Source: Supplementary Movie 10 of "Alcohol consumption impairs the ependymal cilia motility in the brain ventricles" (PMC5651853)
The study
The authors film motile cilia on the ependymal cells lining the brain ventricles, sort them into three types by beating frequency and beating angle, and test whether ethanol affects their beating, either added to mouse brain slices or given to living rats by mouth.

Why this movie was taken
It is the ethanol-group recording of type II cilia in the lateral ventricle (label: LV_Type II_EtOH); Movie 9 is the water-gavaged control. Two-month-old Wistar rats received 95% ethanol, diluted in water, by oral gavage at 6 g per kg body weight (the figure legend says for seven days). The brain was then dissected and living tissue filmed. Single-panel greyscale differential interference contrast (DIC), 60x oil objective; no fluorescent marker. 200 frames. The legend says 200 frames per second (about 1 s in all), but the printed clock runs from 00:00 to 00:31, apparently min:s; the real frame interval is therefore unsure. No scale bar.

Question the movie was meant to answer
How do type II cilia of the lateral ventricle beat in a rat given ethanol, compared with a water-gavaged control?

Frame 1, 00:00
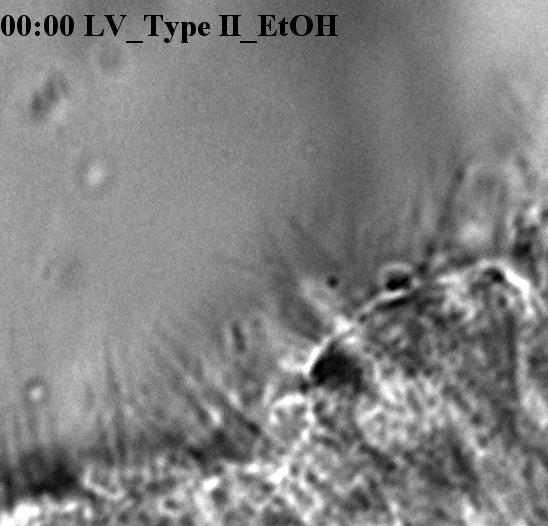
Ependymal cells line the lateral ventricle as a single epithelial layer, and each multiciliated cell carries a tuft of motile cilia that helps move cerebrospinal fluid along the wall. Each cilium normally has a 9+2 axoneme: dynein arms burn ATP to slide neighbouring microtubule doublets, and the axoneme's linkages turn that sliding into bending. Basal bodies anchored in the apical cortex set the beat direction, so a tuft can drive directed flow.

The experiment asks whether ethanol given to the living rat leaves a change in beat frequency or angle that survives in dissected tissue. In airway cilia, brief ethanol exposure speeds beating through nitric oxide and cyclic nucleotide kinases, while prolonged exposure blunts stimulated responses [PMC3836567]. Rat ependyma seems less responsive: an hour in 0.1 to 1% ethanol did not significantly change its beat frequency [PMC3626944]. Repeated dosing of the whole animal is a different test.

Here the epithelium is seen in profile, its granular cytoplasm below and fluid above. Cilia still project in long, slender tufts from the flatter stretch and fan out around a domed cell surface, so ethanol treatment has not stripped them from this region. The dome may be normal contour or swelling after dissection, and the rounded body on its surface could be a bleb or debris. The differing tilts could reflect beat phase or surface curvature; one frame cannot show motion or an ethanol effect.

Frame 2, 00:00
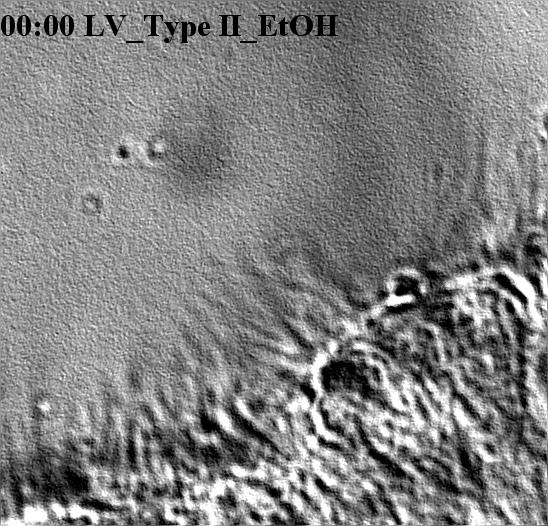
The ependymal cilia are moving while the cells that carry them stay put. Within the same clock second, the tufts on the flatter stretch and the dome's near flank have changed tilt and spacing, and the cilia beyond the dome's crest also lie differently, yet the dome's outline holds its place. That fits dynein-driven bending of the axonemes rather than drift of the whole tissue, and means these axonemes probably still have ATP after ethanol treatment and dissection. Two positions give neither frequency, beat angle nor stroke direction, because several beats may separate them.

Particles in the fluid occupy new positions, as expected if cilia stir it, but they cannot be matched one to one, so flow direction is unknown. The rounded body has stayed on the dome, so it is more likely a bleb or stuck particle than free debris. The harsher cytoplasmic texture probably reflects image contrast rather than a change in the cell.

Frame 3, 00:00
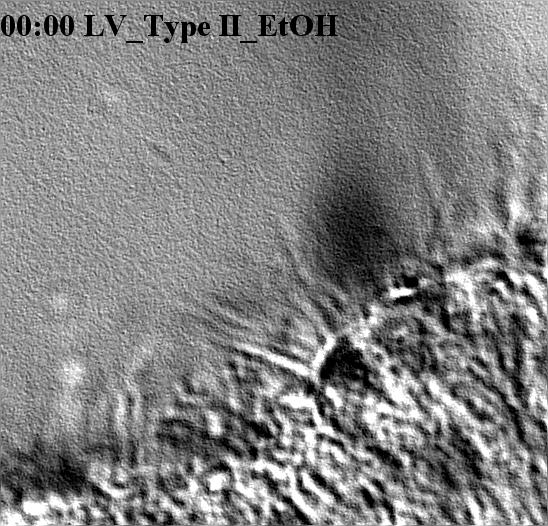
The ependymal cilia have moved to another set of positions, and neighbouring groups no longer lean together. On the dome's near flank, cilia that lay roughly parallel now split into a steeper, gently curved group and a flatter one that includes a straight, sharply resolved shaft. A few cilia on the flatter stretch stand nearly upright, and long ones show beyond the crest. This spread probably means the groups are at different points in their stroke. Fluid coupling between cilia can produce such phase offsets as a metachronal wave, but differing basal-body orientation or surface curvature would also splay them, and no wave can be traced here.

The three fluid particles are gone from their former places, carried off by flow or out of the focal plane. The rounded body stays on the dome, supporting firm attachment. The dome's flank looks more angular and its interior altered; a slight focus or tissue shift is likelier than cell remodelling this fast. Ethanol's effect on frequency or angle remains unresolved.

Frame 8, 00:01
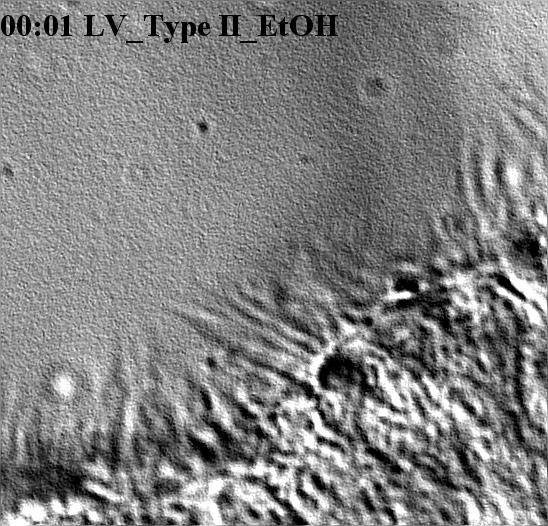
The ependymal cilia keep beating, and those on the dome's near flank have come back into register. They had split into a steep and a flat group. They then bent into hooks, leaned together, bunched steeply and blurred, and now extend as long, nearly parallel shafts. The splay was therefore mostly a passing phase difference, which weakens fixed basal-body misalignment as its cause. Bending along the shaft indicates dynein-driven doublet sliding rather than stiff pivoting. Cilia beyond the crest also change shape, and now stand as a curved fan.

The postures change too much between successive moments to separate power from recovery stroke or count beats, so ethanol's effect on frequency or angle stays open.

Blurred and sharp particles come and go in the fluid, consistent with ciliary stirring. One rounded body only jitters above the flatter tuft, so it is probably snagged among cilia. The dome's flank looks rounded again, supporting a focus or small tissue shift over remodelling.

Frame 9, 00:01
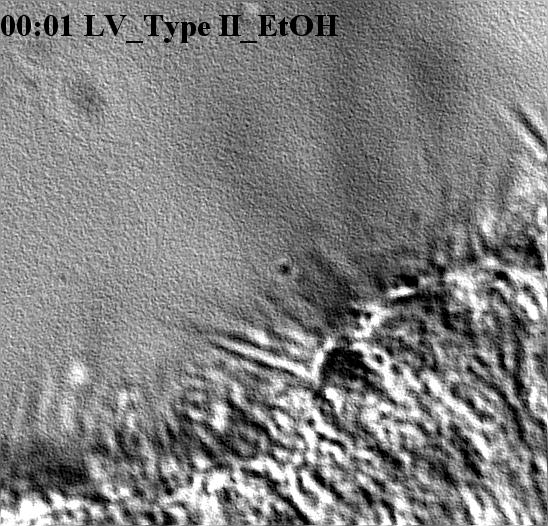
The ependymal cilia have moved out of register again, so the alignment on the dome's near flank was only brief. There, the parallel shafts have given way to a straight, low-leaning bundle, while neighbours higher on the flank are steeper and faint. Splay, alignment and renewed splay at one site support shifting phase between cilia, each driven by its own dyneins and only loosely coupled through the fluid. The bundle may be several cilia moving together or overlapping.

Beyond the crest, the curved fan has dissolved into blurred shafts with one straight, sharp segment farther out, and the upright shafts on the flatter stretch have faded. Cilia probably sweep partly through the focal plane, so apparent length and tilt are imperfect guides to beat angle.

The fluid particles have changed places, and one now lies just above the flank cilia; its path is unknown. The body over the flatter tuft shifts only slightly, still consistent with snagging. Nothing here isolates an ethanol effect.

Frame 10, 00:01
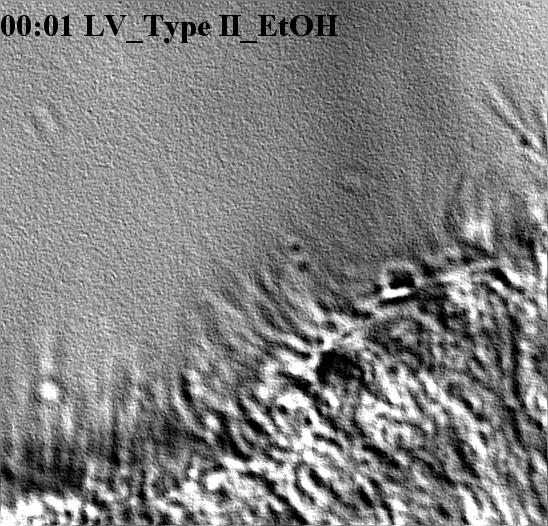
The ependymal cilia on the dome's near flank have risen out of their low lean and spread into a comb of steeper, roughly parallel shafts. Most lie low near the base and turn more upright toward the tip, and cilia at the foot of the dome form crescents curved the same way. A shared bend across neighbours suggests they are near the same point in the beat. The bend itself implies that doublet sliding differs along the axoneme, as when a bend travels from base to tip, though its travel is not resolved here. Separation of the straight bundle supports several cilia having moved or overlapped together.

Upright cilia have reappeared on the flatter stretch, and those beyond the crest now show thin, straight shafts beside curved ones, so phase still differs between regions.

The body over the flatter tuft has shifted farther than before, toward the cell surface; it may be carried by cilia, but loose snagging or drifting particles fit too. Two particles now lie above the flank. Beat angle and ethanol's effect remain unmeasured.

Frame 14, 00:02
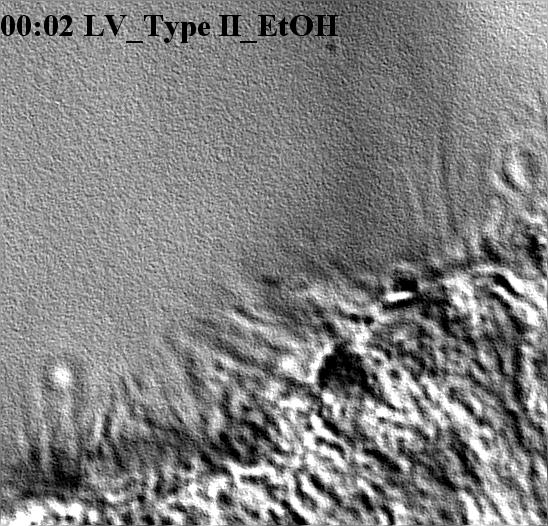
The ependymal cilia on the dome's near flank have gone through another round of straightening and bending, and this time neighbouring groups changed in sequence. The comb opened into long, straight shafts; cilia at the dome's foot then bunched and curled while those higher up stayed straight, and the higher ones shortened and blurred next. Now many shafts extend again at a low lean. That lag is what fluid-coupled axonemes at successive phases would show, perhaps a metachronal wave running up the dome, but one pass at uncertain frame timing could also be aliasing or independent beating.

Beyond the crest, cilia swung from a faint, low state through a curved fan to thin upright shafts, with a loop farther out that may be strongly bent or overlapping cilia.

The body over the flatter tuft dimmed, then returned sharper and farther from the surface, which favours snagging among moving cilia over free drift. Other particles came and went. Sustained bending shows working dynein, not whether ethanol altered its rate.

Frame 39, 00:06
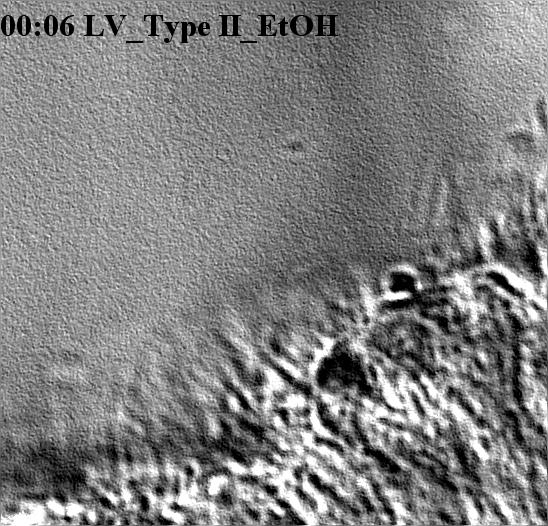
The ependymal cilia keep cycling while the dome that anchors them stays in place, so this is repeated axonemal bending, not tissue drift. On the near flank, the cilia extend as long, straight shafts. The upper ones then rise, curl and blur, and many straighten again before shortening into steeper, indistinct shafts. Twice, cilia at the dome's foot are bunched or curled while those above stay straighter. That recurrence strengthens the case for a phase lag between groups, though not for a wave with a known direction.

Repeated returns to similar postures suggest that dynein activity is alternating across the axoneme, with enough ATP to sustain it. Since the start, postures at the dome's foot have recurred about every 3.2 frames, or roughly 62 Hz if the stated 200 frames per second holds. So few frames per beat can scramble the apparent order of events. An ethanol effect cannot be judged from this alone.

Beyond the crest, thin upright shafts fade, return and shorten again. The body over the flatter tuft lingers but ends faint, so it probably remains loosely trapped and has left focus. Larger particles cross the fluid and vanish, consistent with continued flow.

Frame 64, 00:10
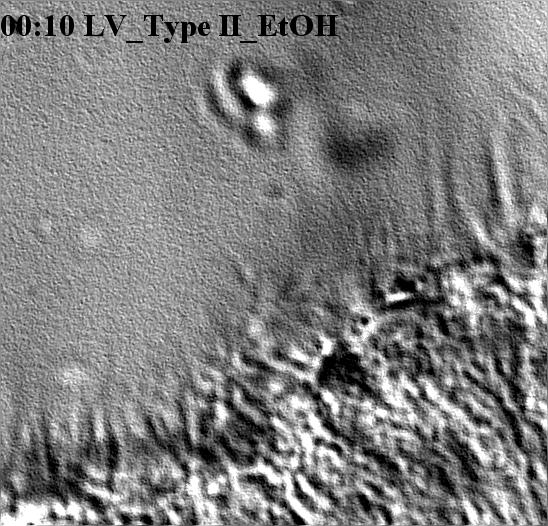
The ependymal cilia go on cycling while large bodies, probably blood cells freed by dissection, pass through the fluid above them. One appears as a ring with a dark centre, much like a biconcave red cell seen face-on. A blurred oval follows, then a sharp, two-lobed body beside a blurred dark one. These could be one cell tumbling and then a second, or several cells crossing the focal plane. Ciliary stirring would carry them, but bath currents would too, and no path is clear enough to give flow direction.

On the near flank, long shafts extend, steepen, shorten and extend again while cilia at the foot curl, a third instance of that lag. The flank shafts are now short and indistinct, while the flatter stretch and the region beyond the crest carry upright cilia, the latter long. Phase still differs between regions, and the cilia keep bending with no visible stalling, but any ethanol effect needs the control.

The rounded body on the dome has lost its ring outline, probably through a focus change.

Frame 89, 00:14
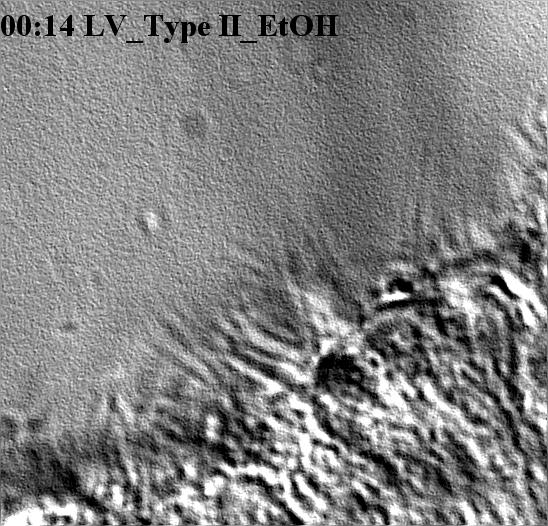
The flank cilia extend and shorten again and again, faster than a casual look suggests. They fanned out as long shafts, the upper ones arched while the lower ones shortened, and then they fanned out again. Bunching next appeared at the dome's foot, then on mid-flank, and last as a short, thick tuft near the crest, while mid-flank shafts are long and low again.

The two fanned postures lie about nine frames apart, but cilia at the dome's foot recur about every 3.3 frames. That spacing therefore spans nearly three beats, and some seven beats have passed since the last note. The rate is close to 60 Hz at 200 frames per second and barely 2 Hz by the printed clock. Rat ependymal cilia in slices averaged about 36 Hz at 37 °C [PMC3555703], so the clock probably shows slowed playback. With only three frames per beat, the foot-first order cannot show which group leads. Without the control, this is not an ethanol effect.

The flatter stretch has just lost most of its upright cilia to a low or out-of-focus state. The body above it kept to the same small patch for most of the interval, shifting by less than half a cilium's length, which favours attachment or trapping at the tips; only in the last frame is it missing. The presumed blood cells have gone.

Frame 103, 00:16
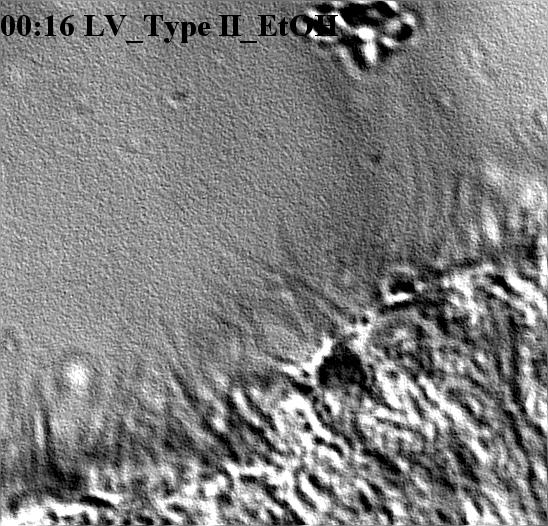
The flank cilia run through about four more beats, and cilia at the dome's foot again differ in phase from those above. Cilia at the foot hook sharply while mid-flank shafts are still long. The mid-flank cilia then steepen and shorten, and all extend together as parallel shafts before the lower ones shorten again, leaving thin, low-leaning shafts near the crest. Foot and flank share nearly the same beat period, so a repeated offset between them is expected, and coupling through the fluid could maintain it. Each frame skips about a third of a beat, so these postures probably come from different beats and do not show a wave climbing the dome.

The two extended postures lie about 10 to 12 frames apart, which fits three or four beats near 60 Hz at 200 frames per second.

The flatter stretch has regained upright cilia, so its loss was a passing phase or focus change. The small body over it is back in its usual patch, so its absence was equally brief. A blurred, two-lobed body crosses above and vanishes; an irregular clump, probably shed cells or tissue, appears farther out. The dome's rounded body has regained its ring, supporting a focus change.

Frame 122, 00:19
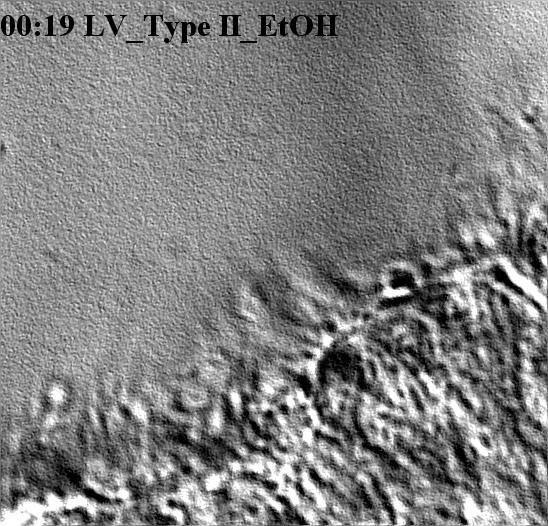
The cilia on the flatter stretch rise and fall repeatedly: they go from upright to low, upright, low and upright again, with like postures about ten frames apart. This is not one slow beat. Near 60 Hz at 200 frames per second, ten frames hold three beats, and over the recording so far the part of this stretch nearest the dome shares the rhythm of the foot and mid-flank. Dynein is therefore driving these regions at a similar rate, and the slow rise and fall is partly an effect of sampling a fast beat three times per cycle.

Their postures still differ. The flatter stretch first stands up while mid-flank cilia are bunched, and the flank extends next. Foot cilia then shorten while thin shafts remain near the crest, both regions next extend together, and the flank ends short and curled along most of its length. A common rhythm with offsets between groups would give this mixture, and no travelling wave can be traced.

The bright body stays over the flatter tuft, fading and returning within the same small patch, so it is most likely a single particle or swelling held at the cilia tips. The clump leaves quickly. Without the control, no ethanol effect can be judged.

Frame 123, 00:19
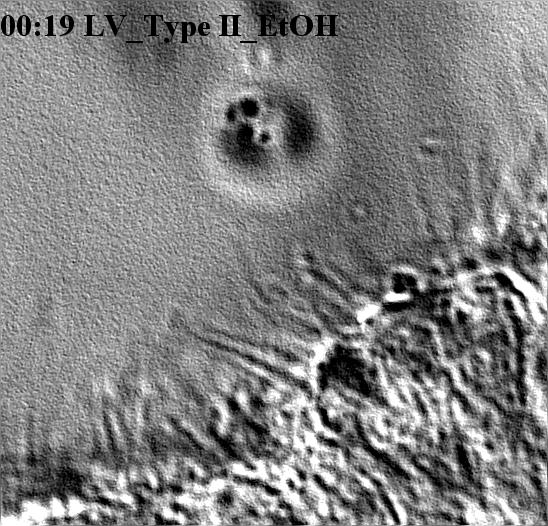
The flank cilia have unfolded from their short, curled state into extension, so that curl was a turning phase of the beat rather than a stall. Mid-flank cilia now project as long, straight, low-leaning shafts and those toward the crest fan out as thinner ones, while cilia at the dome's foot remain hooked. Regional phase differences persist. A beat lasts little more than three frames, so this single step covers about a third of it, enough to carry a cilium from curl to extension.

The flatter stretch carries thin upright cilia, and those beyond the crest also stand longer, so the three regions are near extension together.

A large round body with dark granules and a two-lobed interior has entered the fluid. It is probably a detached cell, perhaps a leukocyte, although defocus could create the halo and lobes. The bright body over the flatter tuft is not visible in this frame. It has dropped out before and returned to the same patch, so it has probably swung or tilted out of focus rather than left. Ethanol's effect remains unresolved.

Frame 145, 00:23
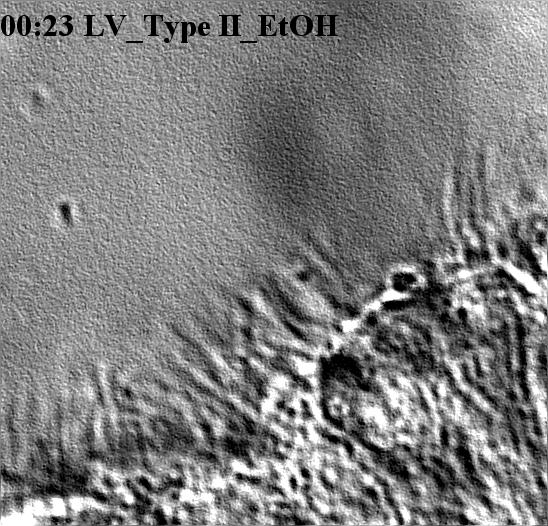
The ependymal cilia complete about six or seven more beats, with the dome's foot and mid-flank often in contrasting postures. Mid-flank cilia shorten into a comb just as foot cilia extend in a long arch; they then lengthen straight and low again while the foot is bunched and hooked. The foot cilia fan out next, and by the end they are long and parallel while those above are steeper and hooked. The two long mid-flank postures lie about 11 frames apart, roughly three beats at a rate near 60 Hz if 200 frames per second is right.

Foot and flank keep nearly the same rhythm, so the contrast is best read as a repeated phase difference between groups beating at one rate. An offset near half a cycle cannot show which group leads, so no wave climbing the dome is established.

The granular cell is gone from its place by the next frame, swept off or out of focus. Other large defocused bodies then cross the fluid in quick succession, probably more detached cells or the same one tumbling, and a diffuse shadow remains at the end. Ethanol's effect still needs the control.

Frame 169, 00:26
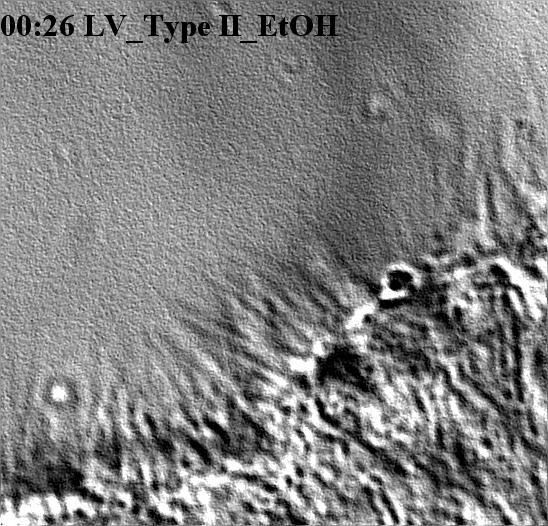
The ependymal cilia keep beating, and their out-of-phase groups look closer together by the end. The long cilia at the dome's foot shorten and curl while the mid-flank cilia swing into low, straight shafts. Similar low flank postures return as the foot cilia partly extend and hook again, then both groups fan out with a similar lean. These flank postures are probably successive beats caught at the same phase rather than a pause, because about seven beats pass in this interval.

The foot cilia recur about every 3.5 frames, or roughly 57 Hz at 200 frames per second, perhaps slightly slower than the 60 to 62 Hz at the start. Cilia beyond the crest look alike about every 12 frames, which fits nearly three beats at about 46 Hz, the weak rhythm found there over the recording so far. Cilia in different regions therefore seem to run at different rates.

The bright body keeps reappearing in its usual patch over the flatter tuft, so one body held at the tips is more likely than repeated passage. The apical rim of the dome has become a sharper, beaded line, most likely a slow focus or tissue shift. Ethanol's effect remains unresolved.

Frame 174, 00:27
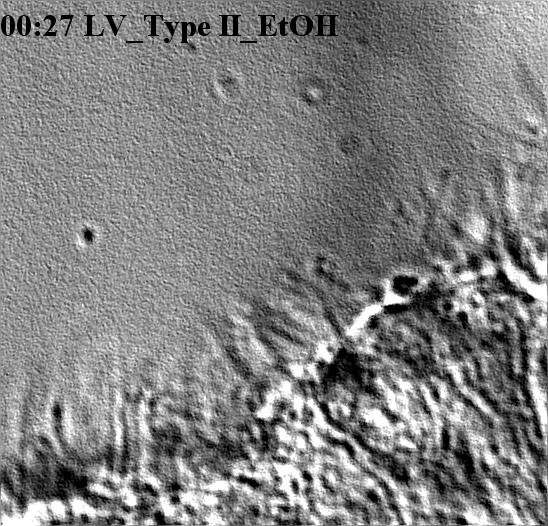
The ependymal cilia repeat their beat about every three to four frames, and here single cycles can almost be followed by eye. At the dome's foot, obliquely leaning shafts curl, blur and lean again three frames later; the curl also returns after three. On the flatter stretch, cilia stand tall, drop into a short, low posture, and are tall again about four frames after they first rose. At 200 frames per second that is roughly 50 to 67 Hz, which brackets the rate near 60 Hz seen earlier, with dynein-driven bending reversing within about 8 milliseconds.

With so few frames per beat, stroke direction is still not secure. Cilia beyond the crest alternate between long, straight shafts and a shorter, curved fan, so other cilia are cycling quickly too.

The bright body jitters in its usual patch over the flatter tuft, then fades at the end. It has kept to that patch since the first frame, consistent with attachment or lasting trapping at the cilia tips. Ethanol's effect still requires the water-gavaged control.

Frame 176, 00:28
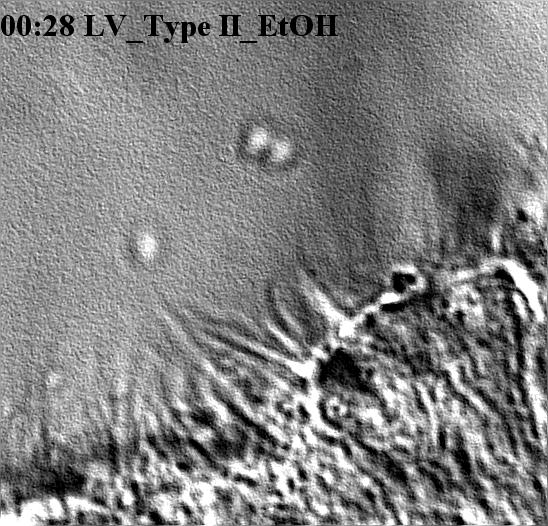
The flank cilia are swinging into extension while those beyond the crest leave their extended phase. Blurred, steep shafts on the near flank separate into a fan of long, straight, low-leaning ones, with a thick bundle near the crest that is probably several cilia overlapping. Meanwhile, thin upright shafts beyond the crest appear briefly beside a strongly curled group, then give way to a broad shadow and a short stub. The regions are again out of phase, as expected if cilia beyond the crest beat more slowly than those on the flank.

The fluid particles are harder to follow than the cilia. The earlier particles vanish within a frame. If the two-lobed body is the one that was blurred a frame before, it moved more than a cilium's length, probably over 10 µm, or at least 2 mm/s at 200 frames per second. A 10 µm cilium swinging through about 90° near 60 Hz would move its tip about that fast, but this body lies well beyond the tips, where flow should be weaker. Two different bodies or a bath current are therefore likelier, and its path is not a safe clock for the beat.

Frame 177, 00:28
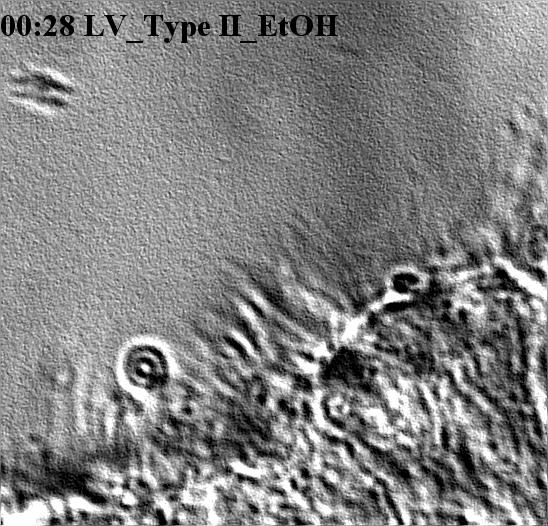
The flank cilia have left their extended phase: the fan of long, low-leaning shafts has become a comb of steeper, roughly parallel ones, sharp only along short segments. Those segments are probably where bent axonemes cross the focal plane, so their length does not give the length of the cilia. The thick bundle near the crest has broken into fainter strands, which supports overlapping cilia rather than one stiff structure. The flatter stretch still carries upright cilia, while beyond the crest the stub has given way to short, blurred tufts, so the regions remain only loosely in step.

A concentric-ringed body now sits at the cilia tips near the dome's foot, and a striped one lies far out in the fluid. Both may be freed blood cells, one face-on and one tilted, although defocus alone can make such rings. Neither can be matched to the earlier bodies, so flow speed, true frame interval and any ethanol effect remain unresolved.

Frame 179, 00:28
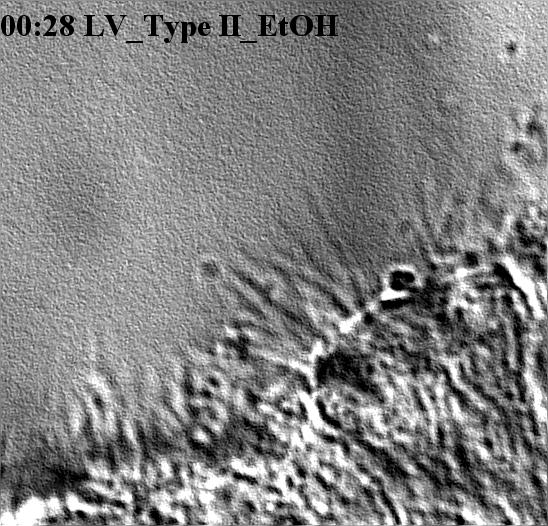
The cilia at the dome's foot and those higher on its flank swap phases, which again puts them in contrasting parts of the beat. Foot cilia first extend as long, straight, oblique shafts while the flank comb shortens and bunches. By the next frame the foot cilia are curled into a cluster of spots, probably bent axonemes crossing the focal plane, and the flank cilia are long, low and straight. A beat lasts little more than three frames, so one step covers about a third of it; that is enough for this exchange, but too coarse to show wave direction.

Cilia on the flatter stretch go from upright to crescent-shaped, while those beyond the crest stand upright and then splay into a thin fan.

The ringed body leaves the cilia tips within one frame, so it was not firmly trapped. A small speck far out may have moved less than a cilium's length along the wall, but it could be two particles. Ethanol's effect remains unresolved.

